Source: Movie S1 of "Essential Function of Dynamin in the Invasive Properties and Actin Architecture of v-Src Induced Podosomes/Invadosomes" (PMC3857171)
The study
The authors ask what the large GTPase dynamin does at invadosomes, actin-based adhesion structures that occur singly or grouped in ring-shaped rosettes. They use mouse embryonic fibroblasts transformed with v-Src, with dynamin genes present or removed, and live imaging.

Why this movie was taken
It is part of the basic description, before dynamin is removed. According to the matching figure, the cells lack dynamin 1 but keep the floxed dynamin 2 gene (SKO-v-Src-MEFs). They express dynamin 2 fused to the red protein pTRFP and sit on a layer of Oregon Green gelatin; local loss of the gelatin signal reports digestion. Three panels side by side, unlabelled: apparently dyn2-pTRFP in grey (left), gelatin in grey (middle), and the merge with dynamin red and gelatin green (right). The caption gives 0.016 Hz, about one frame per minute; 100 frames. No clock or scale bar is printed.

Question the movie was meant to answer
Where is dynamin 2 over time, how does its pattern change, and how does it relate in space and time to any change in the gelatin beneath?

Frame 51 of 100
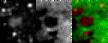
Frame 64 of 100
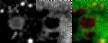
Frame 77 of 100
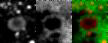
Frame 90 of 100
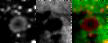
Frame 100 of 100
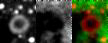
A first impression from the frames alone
A dynamin 2 focus appears to travel around the rosette rim before separating from it. Seen: relative to the ring centre, the focus changes bearing steadily in one direction. It is below and slightly to the side at 66-71, oblique at 77-83, and almost directly lateral by 90-91. That is an arc of roughly 50 degrees (read by eye) in about 25 min. Over the same period it goes from embedded in the rim to clearly outside it, then fades around 94. The notes treat it as a bump that separates and do not mention tangential movement. Inference: a rim unit or attached membrane compartment may be carried along the rosette by actin flow, or the rim itself may rotate. Foci appearing in turn at neighbouring sites could look the same.

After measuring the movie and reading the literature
Dynamin spot slides past rosette, rim not rotating
In one rosette, one bright dynamin 2 spot (or two spots in turn) changes its bearing by about 57 degrees over 26 frames, but it moves away on a nearly straight path and swings fastest once outside, and no common rotation of the rosette was found, so it looks more like an ordinary mobile spot than a piece carried round the rim.

First, what could not be tested. This is one event in one rosette. Movie S1 has no actin or membrane marker and about one frame per minute, so neither the cause of the movement nor the identity of the spot can be established. The other movies give no usable answer: the tracker applied to S2, S9 and S10 failed to find the known spot in S1.

The spot itself is real. A compact dynamin 2 peak is measured in every frame from 66 to 94, and its bearing around the ring falls from 57 degrees to about 0 by frame 92. Shifting the assumed centre by a pixel leaves 50-66 degrees, and drift is only 1-2 pixels.

The motion is not a steady journey along the rim. The bearing changes slowly until about frame 87, and 40-44% of the swing comes in frames 88-92, when the spot is already 3-4 pixels outside the rim mid-line. Its distance from the rim grows from 0.5 to over 4 pixels. Up to frame 87 a straight line fits better than an arc of fixed radius. Against my reading, an arc of growing radius fits equally well there, and better over the whole track.

Whether it is one spot is open. Frame 87 is dim. Linking limits of 2 and 2.6 pixels break the track at frame 87; limits of 3 and 3.5 keep it whole. Distance and brightness look continuous, favouring one spot; a weak maximum left at the rim corner, whose visibility depends on the ring model, favours two.

Rotation of the rosette is not supported. Rim pattern shifts are 0, -4 and +4 degrees at three lags in a coarse test. Of 17 near-rim tracks, two move 30 degrees or more, and they go in opposite directions. One neighbour did turn 12 degrees in the same sense.

The paper describes numerous dynamin spots and radial treadmilling; in the passages read it does not mention tangential motion. Fig. 1A at 110 minutes shows what appears to be this bump without comment, and Fig. S1A shows clathrin pits around invadosomes. Rosette fission (PMC5765046) is the nearest other dynamics I opened, and it is different.

I infer a mobile dynamin spot beside the rosette (45%) or two spots in turn (40%). Transport by rim flow stays possible but weak (10%). What is new is only the path of one spot, so interest is low.

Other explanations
1. Two foci in turn, a rim-corner site and a short-lived outer spot: about 40%. For: track breaks at f87 with limits of 2 and 2.6 px, a rim maximum persists f89-100, two maxima coexist f89-91, foci occupied this corner earlier, f54 and f57-58. Against: one track at 3 and 3.5 px, and continuous r-R and brightness. Deciding test (2-5 s imaging) cannot be run.
2. A rim unit carried tangentially by actin flow: about 10%. For: starts on the rim, bearing falls throughout, growing-radius arc fits. Against: r-R grows, fastest swing is outside the rim, the only other near-rim track with 30 deg or more goes the opposite way. Needs an actin channel; S1 has none.
3. Whole-rim rotation: about 3%. Rim cross-correlation without the focus sector gives medians 0, -4, +4 deg at lags 3, 5, 10, but wide IQRs (e.g. -16 to 0); an imposed -10 deg at lag 5 read -16, so the test is coarse. The below-ring focus also moved 12 deg in the same sense (96 to 84, f60-100), others 0 to 13 deg in either sense.
4. Drift, growth or centre error: about 2%.

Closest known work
PMC3857171 (source, opened): same rosette and apparently the same bump in a still; numerous dynamin spots reported. Its movement is not described in the passages read. PMC5765046 (opened, passages): podosome rosettes in Src-transformed fibroblasts divide by fission and carry actin spikes; whole rosettes and actin, not a dynamin focus. PMC5773524 (opened, passages): invadosome motility in NIH-Src cells depends on liprin-alpha1; different marker, not a focus at a rosette rim. PMC2409078 and PMC7070051 (abstracts only): dynamin in clathrin-mediated endocytosis; clathrin endocytosis at podosome-like adhesions. Searches on rotation or tangential movement gave no direct match. Left as new: only the path of one focus.

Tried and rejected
Gelatin-hole centroid failed (merged with the dark area at left); ring centre is from annulus fits with a robust linear trend, and fits after f95 failed. The first residual script crashed at f92; frames 86-97 were redone with a circular ring. In that redo the separate rim maximum seen at f89-91 in a check is not detected, and reappears weakly at f92 (36 deg, amplitude 15), so its visibility depends on the ring model. The Kendall p-value ignores autocorrelation; the random-walk p is 0.04. The tracker used on other movies failed its positive control. Needed and not possible: faster sampling, actin and membrane markers. Times are in frames: the 0.016 Hz caption was not matched to the figure's minute labels.

